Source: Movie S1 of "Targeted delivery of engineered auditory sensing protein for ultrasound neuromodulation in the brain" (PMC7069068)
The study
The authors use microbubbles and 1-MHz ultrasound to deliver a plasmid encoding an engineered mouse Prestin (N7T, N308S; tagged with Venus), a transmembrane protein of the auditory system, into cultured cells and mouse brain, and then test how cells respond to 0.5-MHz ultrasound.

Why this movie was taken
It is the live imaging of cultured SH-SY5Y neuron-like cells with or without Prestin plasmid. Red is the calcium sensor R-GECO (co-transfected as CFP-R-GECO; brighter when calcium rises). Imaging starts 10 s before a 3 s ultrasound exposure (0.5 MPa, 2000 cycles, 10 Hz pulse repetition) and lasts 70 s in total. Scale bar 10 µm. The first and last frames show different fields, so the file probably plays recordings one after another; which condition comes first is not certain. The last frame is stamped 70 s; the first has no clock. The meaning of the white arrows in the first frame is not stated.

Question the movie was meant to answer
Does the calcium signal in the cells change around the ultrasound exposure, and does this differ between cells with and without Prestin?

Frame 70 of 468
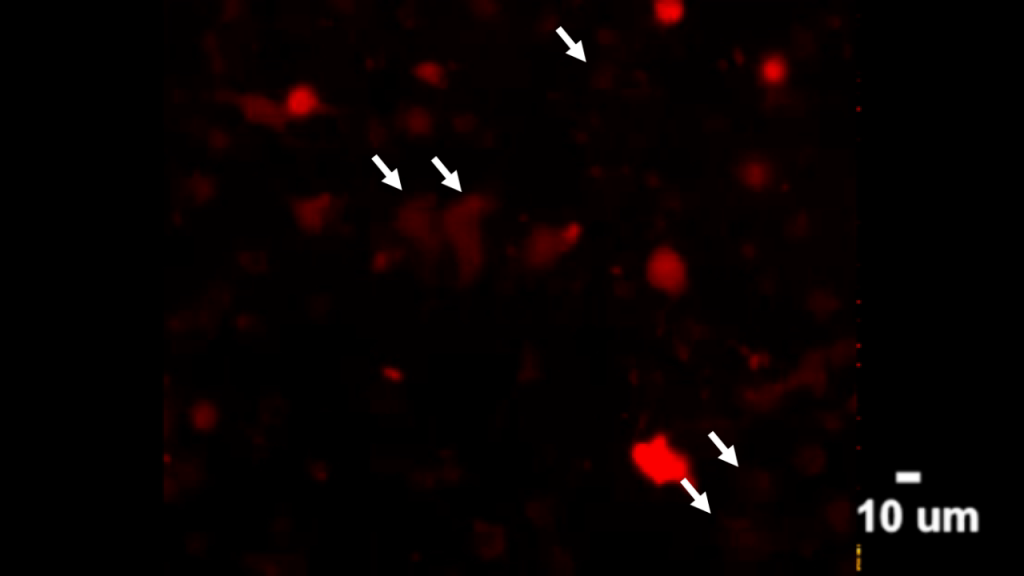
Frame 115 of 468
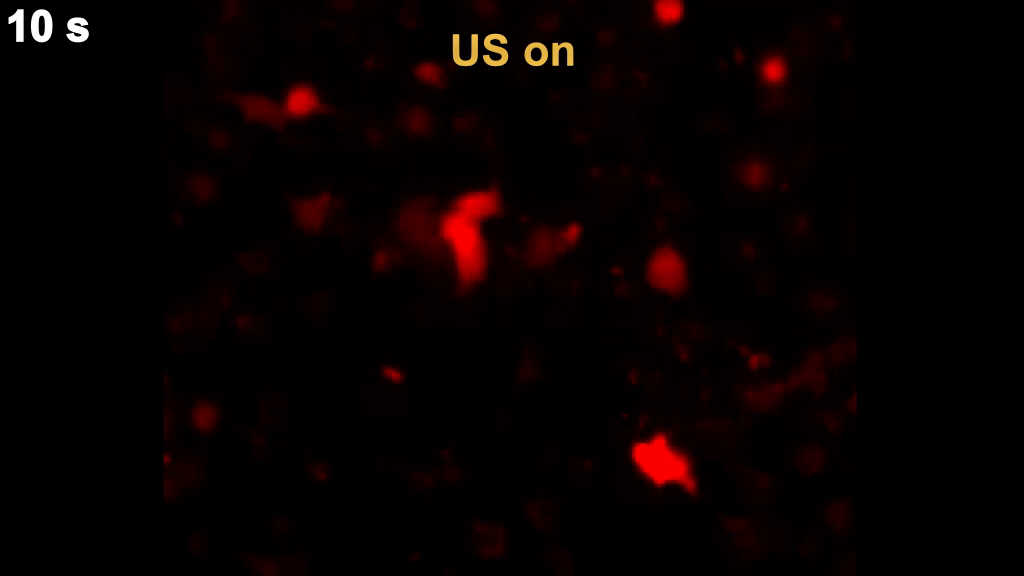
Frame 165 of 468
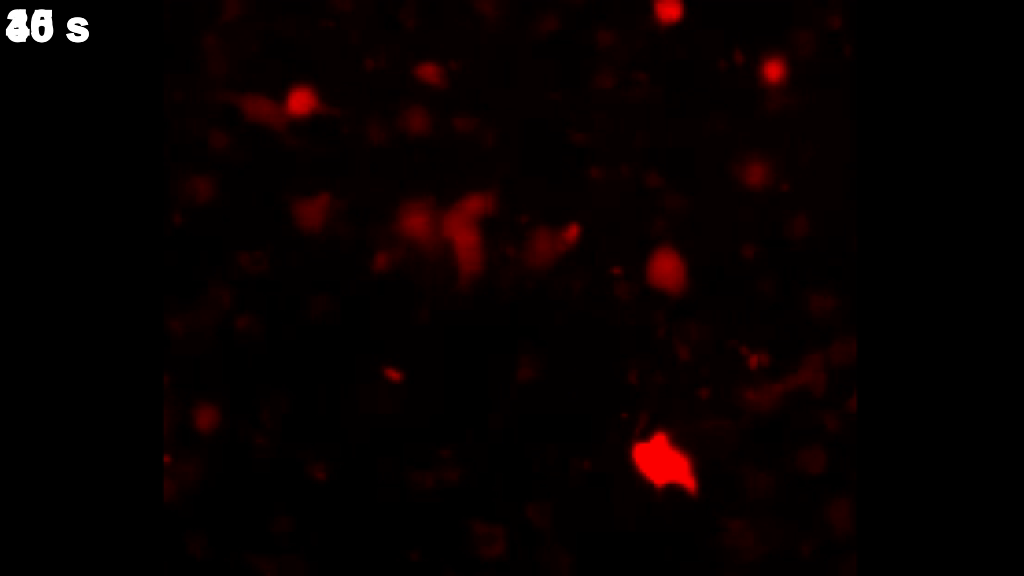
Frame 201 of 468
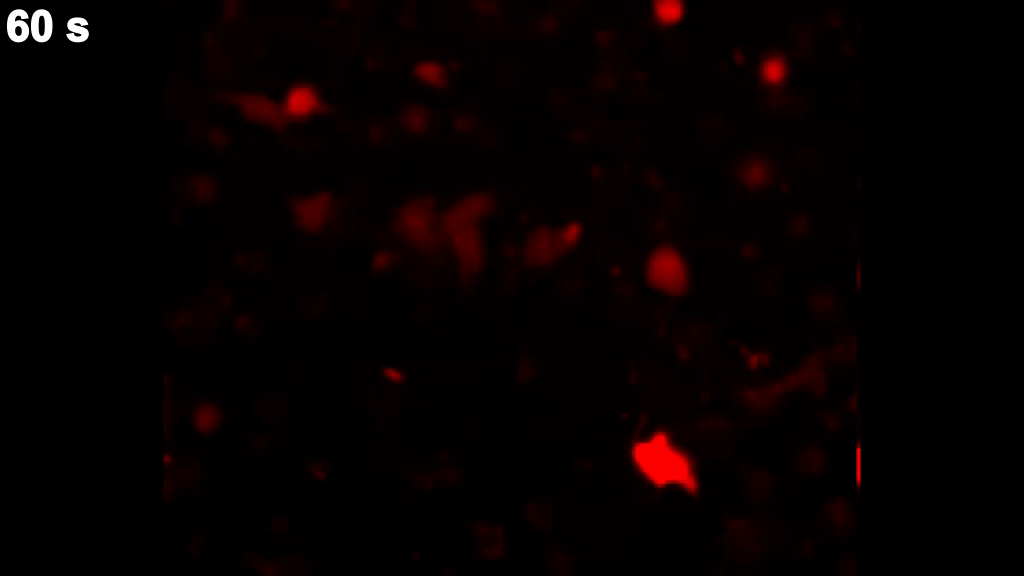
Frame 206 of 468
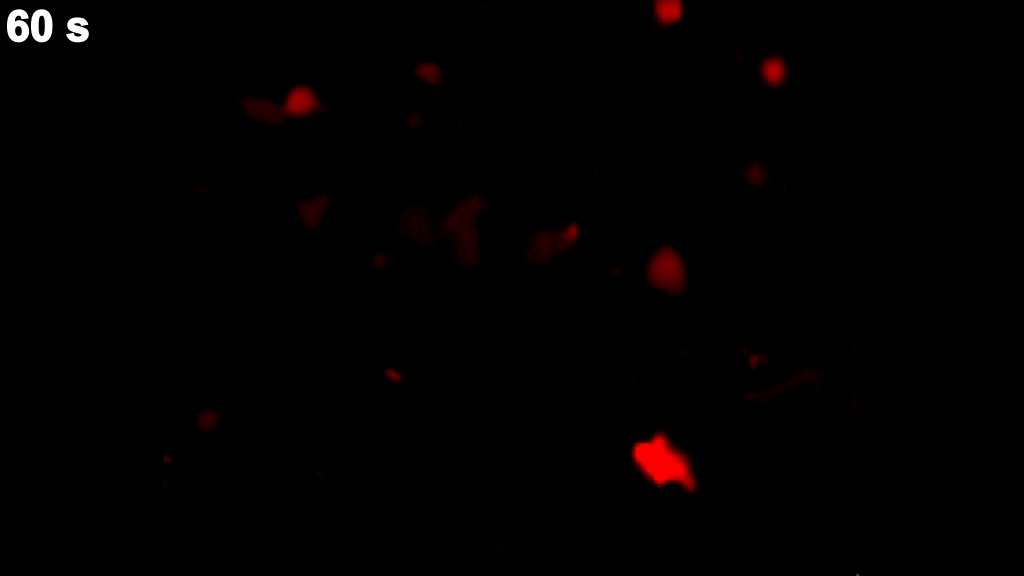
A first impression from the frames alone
Calcium responses to one 3 s exposure are staggered, and several begin after the sound should have ended. Seen: the bent cell is already high in the image stamped 10 s. The distant pair and the adjoining rounded cell brighten only by the 15 s image, the rounded cell peaks near 20 s, and the isolated faint cell brightens briefly near 20 s. Established: channels opened directly by membrane stress would be expected to admit calcium during the stimulus, whereas ER release, ATP signalling or regenerative depolarization can lag by seconds. Inference: ultrasound may trigger calcium directly in a few sensitive cells while others respond through a slower second step. Uneven sensor level could also delay the moment when a rise becomes visible. The roughly 5 s image spacing limits latency estimates.

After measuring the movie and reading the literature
Cells answer one ultrasound burst seconds apart
In one field of Prestin-treated cells, five of five arrowed cells raise their calcium in three steps (1, then 3, then 1 cell) over about 6 seconds on the paper's own plot, which already shows it, and only one of the five clearly starts after the sound should have stopped on that plot.

What caused the delays cannot be tested here: there is one Prestin field, no trigger record and no blocker experiment with timing.

What is seen is an order. All five arrowed cells respond: the bent cell first (frame 111), then three together three images later (123: the rounded neighbour and the distant pair), then the faint cell (131). Reference regions vary little, and partial refreshes without a rise precede the second step. The faint cell is the weakest case. Its rise is local (20 -> 37 while its surroundings go 10 -> 11), but the untreated field drifts by nearly as much late in its run, and a spot only slightly away shows nothing. That drift is slow and spread over the field, not tied to the exposure.

The claim that several cells start after the sound is mostly a clock matter. The movie reproduces four printed curves closely (r = 0.988-0.999) if each image is one 1.25 s sample, but the stamped clock runs about twice as fast as the figure axis. I cannot tell which is right. On the figure, three of five cells start at the nominal end of the exposure, about 13 s, and one of five clearly later; on the stamp, four of five are late. The bent cell brightens before the 'US on' caption, so captions cannot settle it.

A cell-by-cell threshold is my best guess: Prestin is not itself a channel, and ultrasound can load calcium gradually, though published delays are near 0.2 s. ATP spread is established for ultrasound in cancer cells, but the near neighbour and the far pair rise in the same image, which does not look like a wave from the bent cell. The saturated angular cell beside the pair also brightens at its edge then, so a hidden local source remains possible. Thapsigargin did not lower response probability, which disfavours stores but says nothing of timing.

The finding is already in the source paper. Fig. 7B plots these cells with these staggered onsets, uncommented in the passages read; spread response times after focused ultrasound are also in print elsewhere. The side result is bookkeeping: the 'cell 1' curve is the pixel trace of ROI 4 and the 'cell 4' curve that of ROI 1. Fast, triggered imaging with and without apyrase would settle the biology.

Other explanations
1) Paracrine signal such as ATP. For: established for focused ultrasound, blocked by apyrase and suramin (PMC7325310); late onsets. Against: near and distant cells rise in the same image; by a rough scale-bar estimate about 20 and 150 um from the bent cell, and free diffusion over the latter would take tens of seconds (inference). A source outside focus, or the saturated angular cell next to the pair, whose edge brightens in the same image, cannot be excluded. About 0.2. 
2) Store release as second step. Against: EGTA but not thapsigargin lowers response probability (Fig. S2); that test did not time responses. About 0.1. 
3) Gap-junction spread, bent to rounded cell. Cannot serve the pair or faint cell. About 0.05. 
4) Sampling, dim sensor or clock error. Against: rounded and bent cells were equally bright at baseline (55, 49), and a clock error cannot change order. For: explains much of 'after the sound', and dimness may delay the pair and faint cell. About 0.15. 
5) Unrelated spontaneous events. Against: Fig. S1 flat, five cluster. For: Fig. S2 shows about 1 % response probability even with Venus, and the faint cell is one small blink. About 0.05. 
6) Light bleed from bent to rounded cell. Rounded stayed 57-61 while bent reached 196. Negligible.

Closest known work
Nearest outside the source: PMC7325310 (opened, find passages only): scatter of first-response time per cell after focused ultrasound in PC-3 cells, plus ATP/P2-dependent intercellular waves; differs in cell type, 46 MHz, 150 s stimulus and PANX1 store release. 
PMC7069068 (source, opened): plots the identical staggered traces without comment. 
PMC8789820 (opened, find passages only): gradual calcium build-up and amplification, about 200 ms delay; neurons, much shorter lag. 
PMC12846731 (opened, find passages only): same ultrasound settings, newer Prestin variants, group time courses; no latency analysis in the passages. 
PMC7804118 (opened, find passages only): Piezo1, timing within a cell. 
Left as new: nothing biological; only the clock and curve-label mismatch.

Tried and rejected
Stale compression blocks as cause of the order (rejected). Light bleed into the rounded cell (rejected). Stamped clock as time base (poor fit to the printed curves). Dim sensor (rejected for the rounded cell only). My first statement that the faint rise is 8-10 SD is withdrawn: control drift reaches the same size, and only its local, transient form supports it. Late darkening of the file not read as biology, since reference cells fall too. The small second hump of cell 5 in Fig. 7B could not be checked at the display floor.

